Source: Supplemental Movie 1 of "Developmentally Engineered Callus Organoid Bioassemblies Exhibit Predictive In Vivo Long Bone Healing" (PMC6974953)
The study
The authors culture human periosteum-derived cells (hPDCs, pooled from several donors) in small agarose microwells in a serum-free, chemically defined chondrogenic medium containing BMP-2, GDF5, TGF-β1, BMP-6, FGF-2 and the Rho-kinase inhibitor Y27632. They follow the cultures for up to 4 weeks and test them as building modules for bone repair.

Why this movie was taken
It covers the earliest stage of the culture, after seeding on day 0; the text cites it for the first 5 h. Transmitted-light (bright-field type) view, grey scale, no fluorescent marker and no genetic modification. One field with many round microwells, moulded from pillars 200 µm in diameter, each seeded with about 250 cells on average. There is one condition and one panel. No clock or scale bar is visible in the frames supplied; the frame interval and exact length of the movie are not stated.

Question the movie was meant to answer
How do the cells in each microwell behave, individually and relative to one another, in the first hours after seeding?

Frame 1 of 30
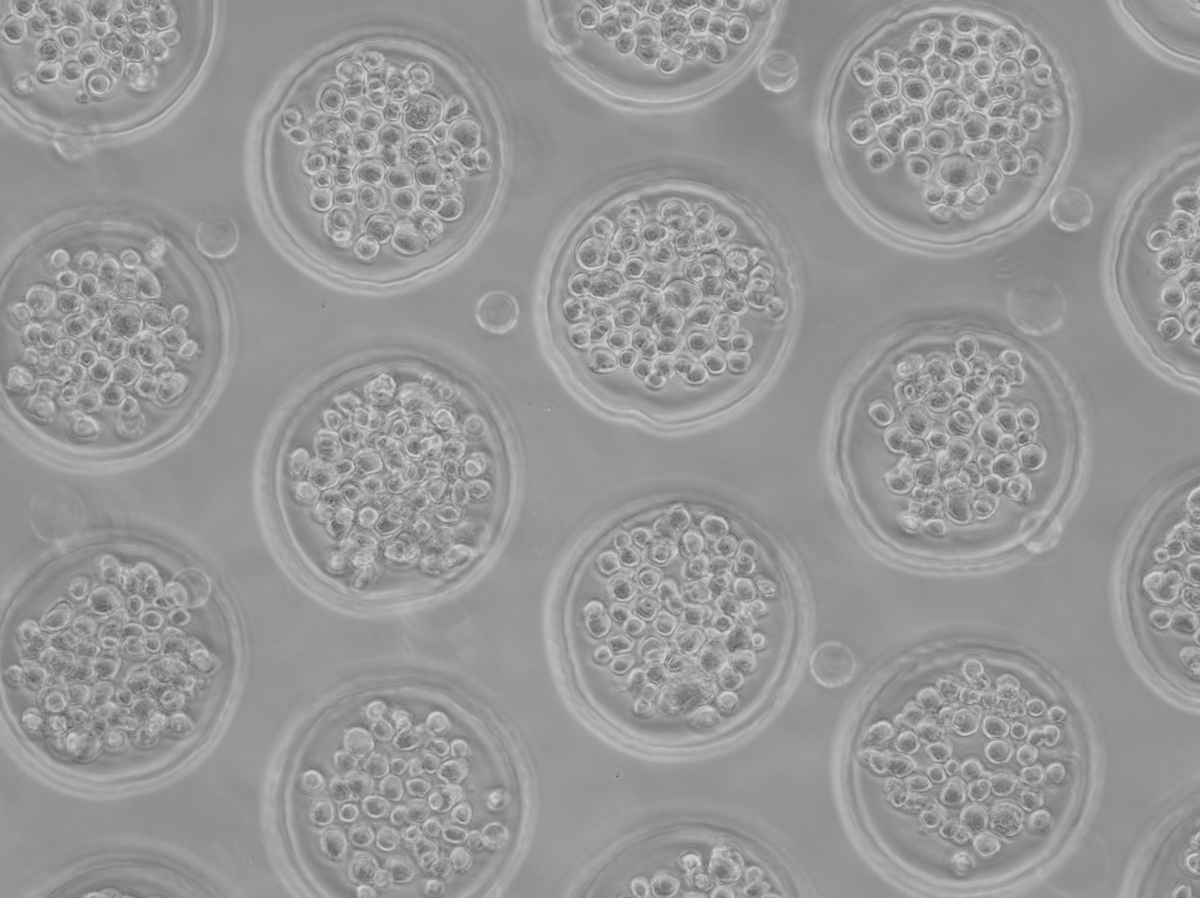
Human periosteal progenitor cells, freshly detached from culture plastic and from one another, have settled into agarose wells that give their integrins almost nothing to grip, so each cell's only lasting partners are its neighbours. Which adhesion molecule acts first depends on the cell: in rabbit marrow stromal cells in suspension, aggregation goes with cadherin expression, and in chondrocytes with integrin β1 [PMC6669002]. Fibroblasts detached with trypsin-EDTA lose N-cadherin and compact as it returns [PMC7787963], so contacts here may also start weak and strengthen. Actomyosin tension at the free surface should then pull the group together. This crowding resembles the condensation that precedes cartilage formation, which the BMPs, GDF5 and TGF-β1 are meant to promote over later days. Y27632 should support survival after dissociation but also lower Rho-kinase-driven myosin tension, so how the cells gather under partly restrained contractility is an open question here.

At this point the cells are a settled crowd, not yet a tissue. Nearly every cell is round and separately outlined, as expected without spread adhesions, and many only touch, leaving gaps between them. The groups have ragged edges with single cells protruding, and a cell-free margin separates most from the wall, probably because cells sedimented toward the well centre. Cell size and number vary between wells; overlapping outlines suggest more than one layer in places, so visible cells undercount the load.

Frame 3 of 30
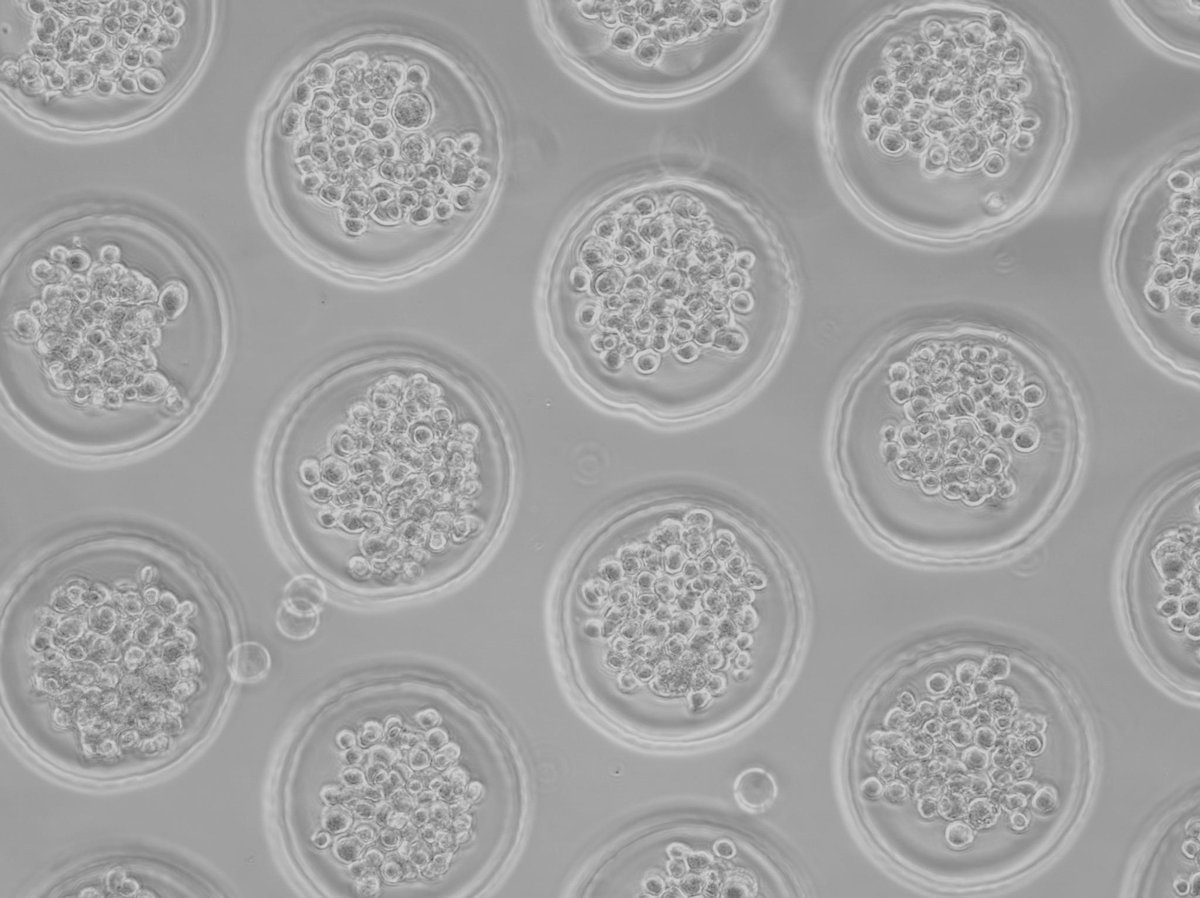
The progenitors are turning contact into cohesion: loose crowds are drawing into denser groups that cover roughly a tenth less area than at the start, with most gaps between neighbours closing and the cell-free margin widening in most wells. Early adhesions probably enlarge contacts and carry neighbours along. Cells piling over one another could also shrink the footprint, since overlapping outlines are more common now, so this is not yet proof of active contraction.

Wells differ in timing. One group near the left edge stayed broad at first, then pulled in sharply; its interior cells have blurred together and its border is notched, as if cohesion and tension were uneven. The group at the upper right drew in the tail of cells that trailed from it. A small, out-of-focus round body now lies beside that group; it was not there one frame earlier, so it more likely drifted or sank in than was left behind. Edge cells mostly remain round, so surface smoothing has barely begun. Gathering therefore proceeds with Y27632 present, though its effect cannot be judged without a control.

Several groups now sit off-centre toward the same side, so drift or tilt may contribute.

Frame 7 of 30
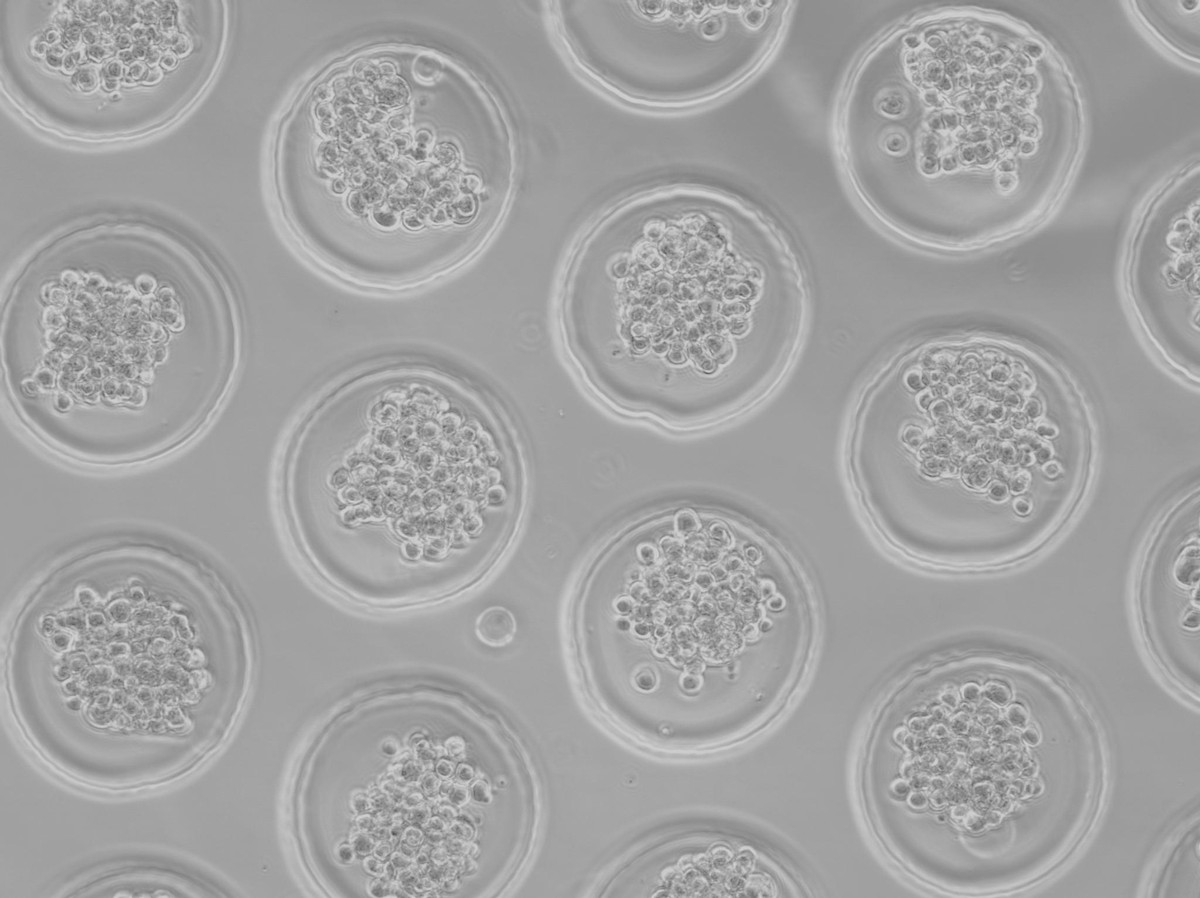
The progenitors now behave as a cohesive but still deformable network, shrinking faster than the whole group can round up. The contraction is general: a typical group now covers about 70% of its starting area, with the upper-central and lower-central groups pulling in more than the central one. The upper-left group has bent around a deep notch and the left-edge one has become squarish. These angular shapes suggest that tension passes unevenly through patchy contacts, since a fluid-like aggregate would smooth its border.

Attachment at the margin is still reversible. In the upper-right well, a loose arm of cells reached out, briefly formed a chain toward two stray round cells, then drew back into the group without them. In the lower-right well, separated cells rejoined or were covered as the group tightened, while in the lower-central well round cells lie detached beyond the edge. Weak, short-lived adhesions are the likely reason, though passive movement could contribute.

Most cells remain individually outlined, so cohesion has outpaced any visible fusion into a smooth tissue surface.

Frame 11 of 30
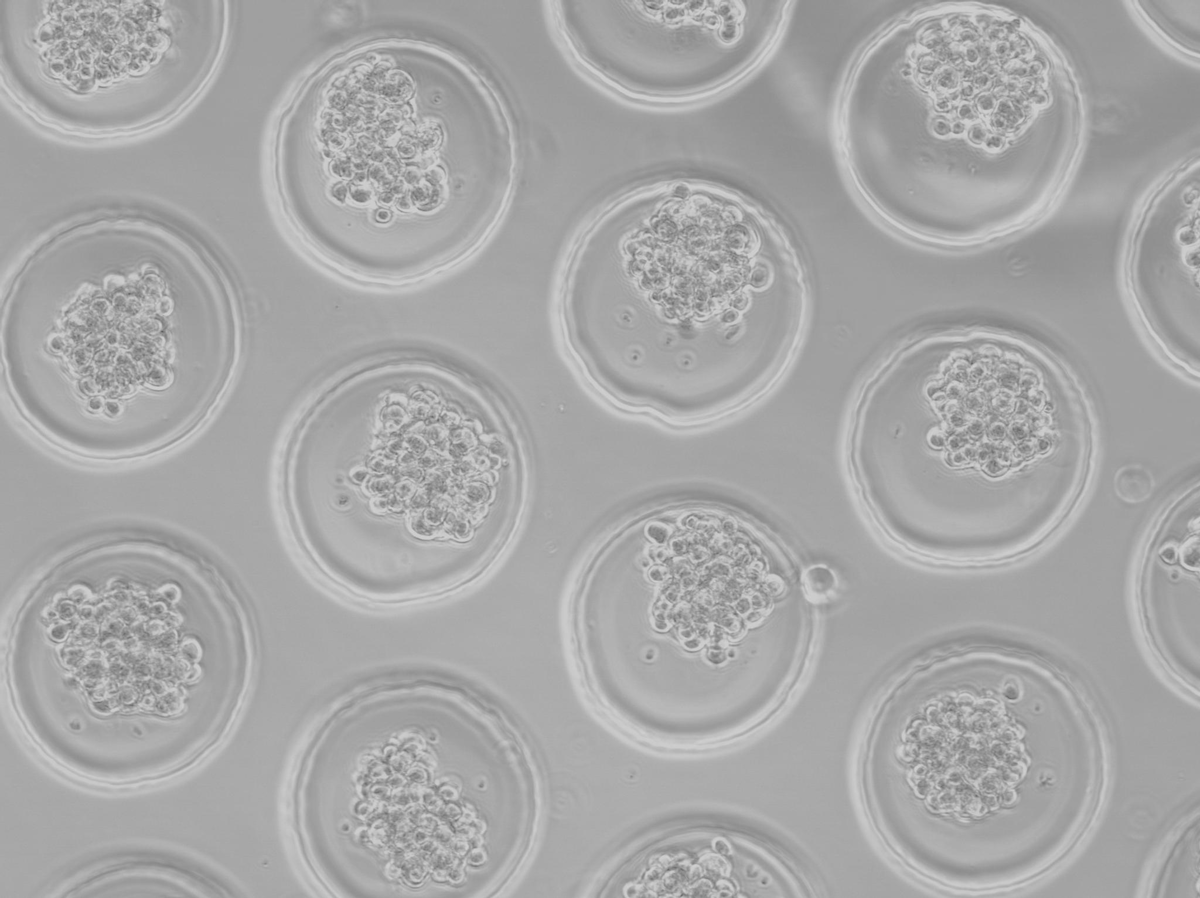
The progenitors are now moving from gathering to compaction, as their contacts hold well enough to absorb ragged edges. The groups are still contracting at about the same proportional rate as before, and a typical one now covers about 55% of its starting area. The middle-right group drew in its trailing cells and became nearly round, and the upper-left group largely filled its deep notch while staying elongated. Neighbours probably slide past one another as adhesion enlarges their contacts, with residual cortical tension helping, although stacking into more layers would also shrink the outline.

The margin still exchanges cells. In the upper-central well, large round cells appeared beside the group, and at least one now sits against its edge, while tiny bodies, probably debris or cell fragments, stayed outside. Those cells may have been shed or floated in: round bodies also change position over the agarose between wells, showing little attachment there and some passive transport. Several groups shifted toward the same wall, strengthening the case for drift or tilt.

Progress remains uneven: the lower-left group is still broad, and most surface cells remain distinct.

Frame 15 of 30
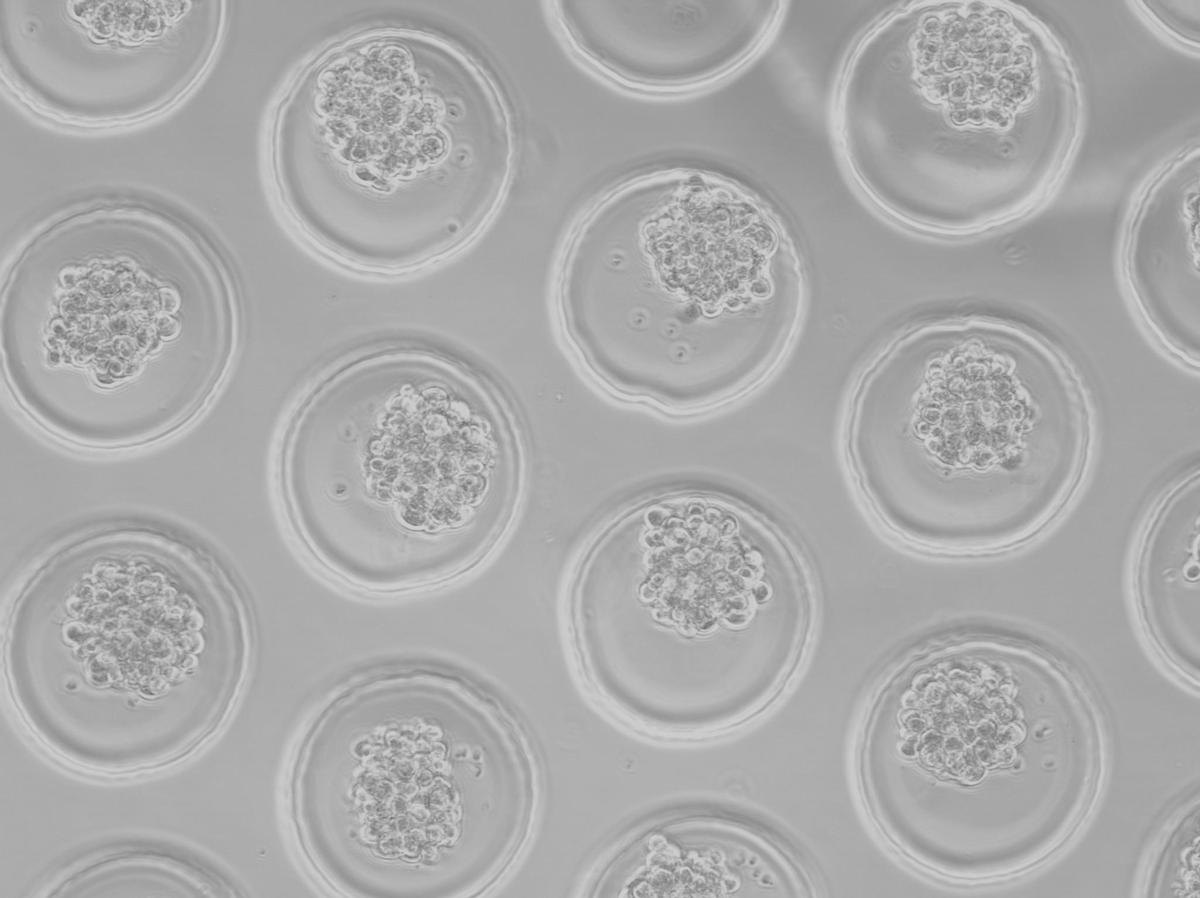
The progenitors are now rounding up while their fast contraction fades. A typical footprint falls only from about 55% to 51% of its starting area, so the groups are probably nearing the packing their present contacts and tension allow. Contacts can rearrange and not merely hold: the lower-left group, the laggard earlier, has pulled in its corners, the left-edge group has absorbed its trailing cells, and the upper-left one is shorter, its notch nearly gone. Neighbour exchange and cortical tension probably drive this together, since losing protrusions lowers the exposed surface. The lower-central group still keeps a corner of cells and the one below and left of it remains oblong, so relaxation is slow and uneven.

The groups also capture late arrivals. In the lower-central well, a large round cell lying just outside the rim was next seen over the rim, then against the group, and what is probably the same cell now forms part of its margin. In the upper-central well, the large round cell at the margin has been drawn into the outline. Dark bodies stay at the edges of this group and the middle-right one, perhaps dying cells or debris that adhere poorly.

Most surface cells still bulge individually, so compaction remains incomplete. The upper-left, lower-left and lower-right groups moved further toward the same wall while others stayed put, which fits passive drift but not an equal one in every well.

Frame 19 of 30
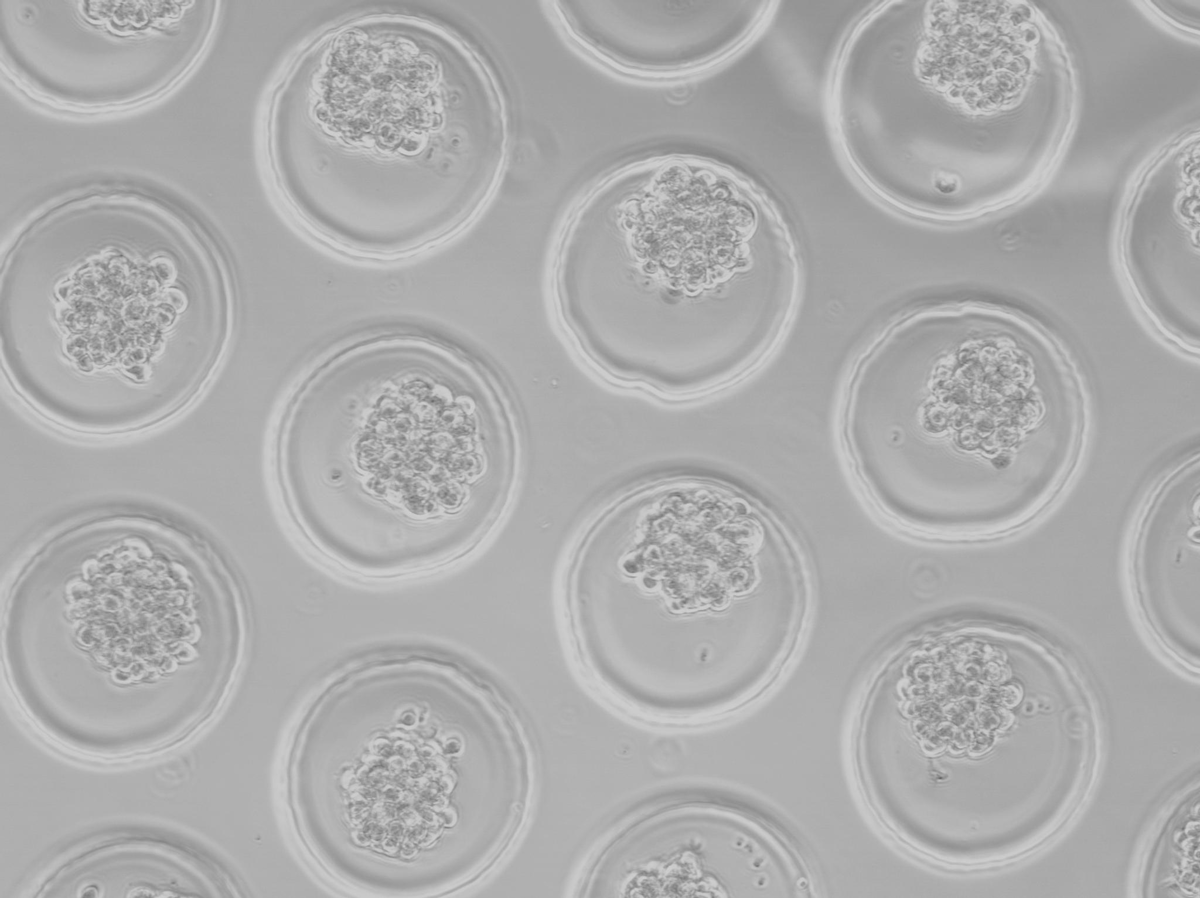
The progenitor groups now change shape more than they shrink, and they move increasingly as units. In most steps a group's surface pattern can be matched from one frame to the next once the group is shifted and slightly turned, which the early crowds did not allow, so many cells are keeping their neighbours over short times. Contacts are still loose enough for slow remodelling: the upper-left group has lost its elongated shape and become a compact, squarish mass. The middle-right group, nearly round earlier, has turned angular again as a large cell bulges from its lower-left flank, and the left-edge group has pushed out a small corner. Rounding is therefore less steady than I implied. Local pulling, cell exchange or tilting of the whole group could each expose such bulges.

Loose bodies still gather at margins. In the lower-left-central well, a dark round cell and smaller bodies now sit at the group's upper edge. Tiny bodies beside the upper-central group have dwindled, but that group moved back toward them, so they may be covered or swept along and not recruited. In the upper-right well, a round body came into focus and settled near the far wall without joining, so it probably sank from the medium rather than being shed.

Distinct surface cells show that compaction remains incomplete.

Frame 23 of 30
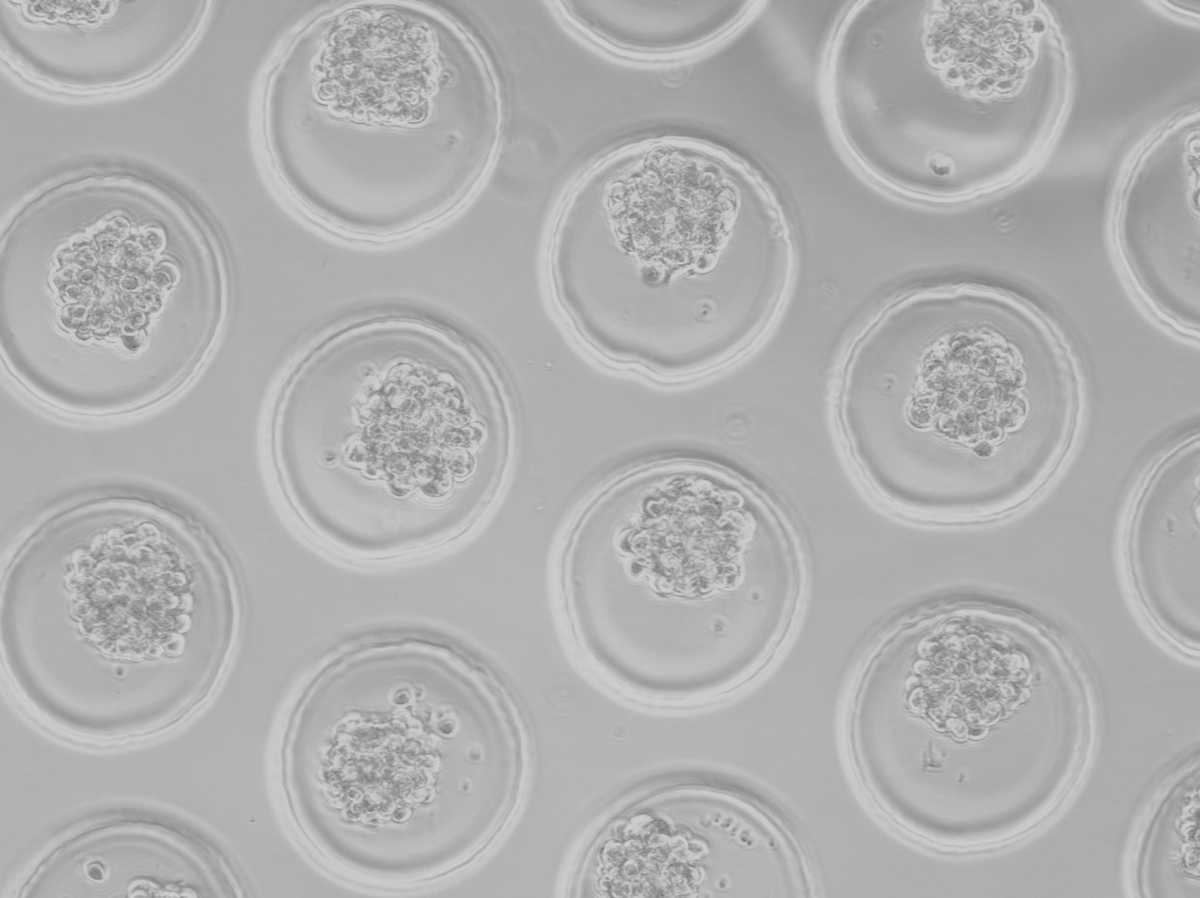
The progenitor groups are holding nearly the same footprint while changing shape, so compaction remains slow. The lower-right and lower-central groups have become rounder, whereas the upper-central one has tapered toward its free end and the central one has pushed a corner of cells toward a nearby stray body. Two processes contribute. Some groups turn a few degrees per frame with their surface pattern largely kept, as the middle-right one has begun to do, showing that contacts now transmit motion across the mass. Changes such as the taper and the new corner are more than turning in the plane and probably reflect local rearrangement under uneven tension, or rolling that brings another side into view.

Attachment does not guarantee incorporation. Dark bodies stay stuck to the margins of the middle-right and upper-central groups without being drawn in, perhaps dying cells that adhere but cannot build contacts. In the lower-left-central well, the main mass has tightened while round cells beside it form a projecting arm, so they have not been recruited into the mass. The lower-right group has drawn away from a strand of debris that stays fixed on the agarose, so the strand was only loosely held by the cells.

Individual surface cells remain distinct, although the upper-left group's interior outlines are harder to resolve.

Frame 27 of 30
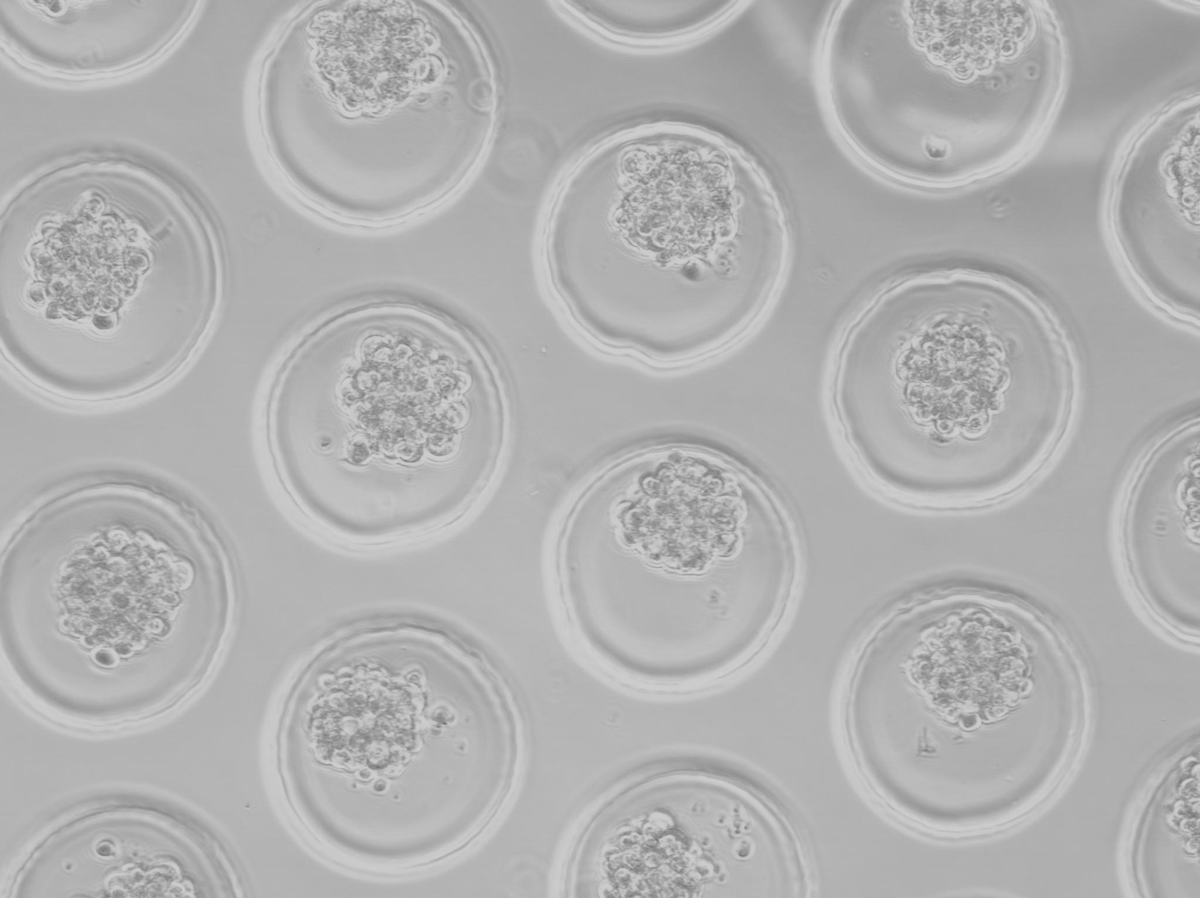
The progenitor groups now turn as cohesive bodies while slowly smoothing some irregularities. The clearest case is the middle-right group, which rotates steadily in one direction, about 8° per frame, with its surface cells largely keeping their places. The dark body on its margin has travelled around the well with it, remaining visible at the edge, so it is attached and carried but not incorporated. This group's lower-left bulge has flattened and the mass is nearly oval, probably through neighbour exchange under cortical tension, although rolling could add to it. The lower-right group rocks back and forth, so its diamond-like and squarer outlines are partly one shape seen at different angles. Cell traction, slight flow or tilt could each turn a group that grips agarose so poorly.

In the lower-left-central well, most of the projecting arm has merged with the main mass, leaving a dark body and fragments at its tip. Beside the upper-central group, stray bodies approached and now touch the margin next to the dark body; contact is not yet incorporation, and drift may have brought them there. That group has lost its taper and become blocky.

Rounding is not universal: the central group keeps a corner of cells, the left-edge group remains lobed, and a large round cell now bulges from the upper-left group. Surface cells still bulge individually, so compaction remains partial.

